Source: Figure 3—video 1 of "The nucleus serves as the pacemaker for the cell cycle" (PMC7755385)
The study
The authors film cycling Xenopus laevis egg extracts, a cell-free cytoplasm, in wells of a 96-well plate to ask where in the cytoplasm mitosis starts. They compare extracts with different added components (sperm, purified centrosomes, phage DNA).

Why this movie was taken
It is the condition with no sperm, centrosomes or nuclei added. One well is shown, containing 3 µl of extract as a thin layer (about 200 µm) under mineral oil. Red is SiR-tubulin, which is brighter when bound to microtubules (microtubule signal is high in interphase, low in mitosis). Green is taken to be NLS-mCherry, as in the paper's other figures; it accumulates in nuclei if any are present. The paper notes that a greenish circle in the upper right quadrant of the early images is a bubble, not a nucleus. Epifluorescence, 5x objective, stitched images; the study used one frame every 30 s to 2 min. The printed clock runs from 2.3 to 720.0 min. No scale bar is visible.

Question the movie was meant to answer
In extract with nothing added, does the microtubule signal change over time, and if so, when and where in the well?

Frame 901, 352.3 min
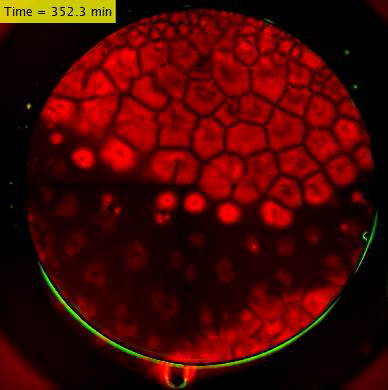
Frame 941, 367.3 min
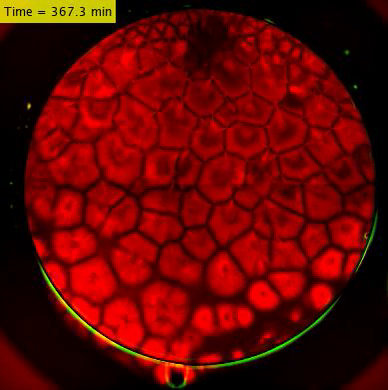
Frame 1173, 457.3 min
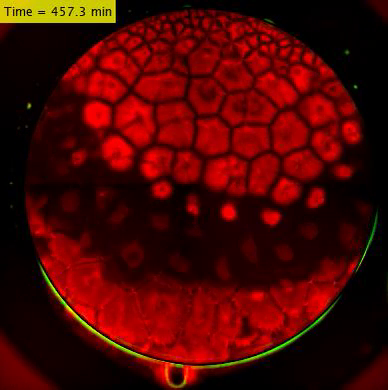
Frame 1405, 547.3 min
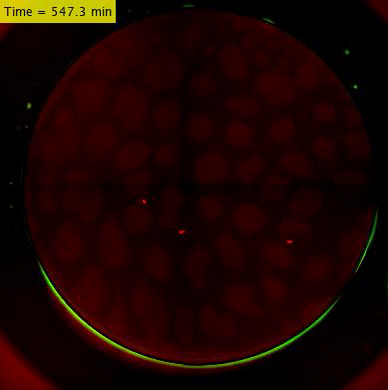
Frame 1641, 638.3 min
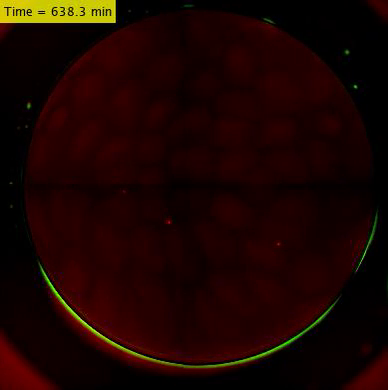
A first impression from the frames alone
Cycling ends in an early collapse from several sides, in which tubulin-poor borders become bright contracting strands. Seen: by 473 min part of one flank and a patch at the pacemaker rim are dark, with thin bright strands along former borders. By 495 min only a branched strand network remains, and by 515 min three clumps. Earlier SiR-tubulin losses left diffuse central remnants rather than bright border strands, and foci returned in about 10 min. The loss also comes sooner than the roughly 58 min cycle predicts and removes young asters. Inference: this is a different transition from mitosis, in which border microtubules are selectively stable or bundled and then contract. Apoptotic wave, ATP depletion and terminal mitotic arrest all remain possible.

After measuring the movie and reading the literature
Dying egg extract leaves shrinking bright border strands
In one well of cycling frog-egg cytoplasm, microtubules are lost for good after nine mitoses, from the rim inwards, and the formerly dark lines between cell-like compartments stay lit a few minutes longer than the compartments, then break into shrinking strands and clumps.

A film of frog-egg cytoplasm with nothing added shows nine rounds of microtubule loss and return, then goes dark for good. Is that ending simply a tenth mitosis? The tests that would settle the cause (caspase, ATP and Cdk1 reporters) were not done and cannot be done on this film.

The ending is real and is not an ordinary mitosis. Red signal in the well drops to about a third between 477 and 496 min and never returns, while light outside stays almost constant. Parts of the left flank lose microtubules less than 30 min after their ninth mitosis, when the usual interval is about 56 min. Mitosis 9 swept from the top rim downward; the last loss converges inward from every side and is slower at each point, 6.3 min against 2.5-4.7. Part of the bottom never rebuilt after mitosis 9, which fits mitotic arrest there.

In interphase, dark tubulin-poor lines separate the compartments. In the collapse the interiors fade first and the same lines are left brighter: bright ridges at frame 1265 match dark ridges at 1217 (correlation +0.26, shifted 95% level 0.03), while 14 of 14 mitotic comparisons are negative. In about 92 of 113 overlapping collapse tiles the border exceeded the interior by 15%. So did 19% of 393, 3% of 413 and 21% of 348 mitotic tiles, and about 6 of 18 tiles that never rebuilt after mitosis 9. The difference is strong, not absolute, and comes from one well. The strands then shorten and clump while losing most of their signal, so contraction is likely but not separated from depolymerisation.

Four of five other movies end in permanent microtubule loss. Only one of those four, with phage DNA, shows bright shrinking strands, by eye; three show none. Strands are therefore not a general feature of extract death.

The best reading is apoptosis or a similar terminal failure starting at the rim. The same laboratory has since written that an apoptotic wave destroys microtubule fluorescence in cycling extract, and the source paper mentions possible apoptosis and edge sources. Front speed overlaps that of mitosis and does not support apoptosis in particular. Energy exhaustion and mitotic arrest remain open.

Border hubs that resist depolymerisation are known, as is microtubule contraction in extract. What is left as new is their sequence at extract death, not found in the passages read; the key 2019 compartment paper could not be opened. Figure 3 stops at cycle five.

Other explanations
1. Energy exhaustion or a rim-derived change (oil, oxygen, drying): fits inward loss, slow fall and near-simultaneous centre; if strand shortening is motor-driven, some ATP remained, but that is untested. About 20%.
2. Terminal mitotic arrest (Cdk1 stuck on): PMC11237086 reports arrest with depolymerised microtubules in the most concentrated extracts; part of the bottom never rebuilt after mitosis 9, and about 6 of 18 such tiles also showed bright borders. Against: loss of 5-16 min-old interphase areas and an inward rather than source-outward front. About 20%; mixed causes possible.
3. SiR-tubulin is a docetaxel derivative and could favour survival of dense bundles; not excluded as a contributor. The same dye was present in earlier mitoses, where border contrast mostly did not reverse.
4. Imaging artefact: rejected for the main effect (stable surround, seams masked, 14 of 14 mitotic border controls negative). Speckle around bright clumps is compression.
5. Debris swept together by flow: not excluded for late clumps (after about 500 min); early strands coincide with borders at zero shift.

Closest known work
Nearest: PMC11237086 (opened, passages): same laboratory, cycling extract with SiR-tubulin; an apoptotic wave destroys microtubule fluorescence, and concentrated extracts can arrest in mitosis. Same terminal loss; tubes rather than wells, and no border strands in the passages read. Left as new: only that borders outlast interiors and then shorten at extract death, in one well.
PMC12516129 (opened, passages): border-localised MKLP2/Aurora B asters are plus-end hubs, can fuse, and are 'stable against microtubule depolymerization'; related linear antiparallel bundles clear neighbouring microtubules. Could explain border survival; differs in being studied during compartment formation, not at extract death.
PMC4764591 (opened, passages): Taxol-stabilised networks contract by dynein. Differs in added Taxol and conserved mass; here signal is lost.
PMC7839252 (Cheng and Ferrell 2019): tried, not in the open collection. PMC6263143 (2018): not opened; known only through citations.

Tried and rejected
A whole-well bright-strand length detector was discarded: re-forming asters in mitosis trigger it as strongly. A fixed-region border/interior ratio across mitoses was discarded because a passing front shifts it (ratios up to 2.39 in M7, higher than the collapse's 1.42); replaced by locally time-aligned tiles, which still leave 3-21% of mitotic tiles positive. Front speed was rejected as a test of apoptosis against mitosis, because ranges overlap. Clump A tracking failed. Figure 3's scale bar was not used: rough readings of panel B's bar and its 60 µm/min line seemed inconsistent, so speeds are in px/min and ratios. The first ridge script crashed on a library argument. Strands were not measured in other movies, only viewed.

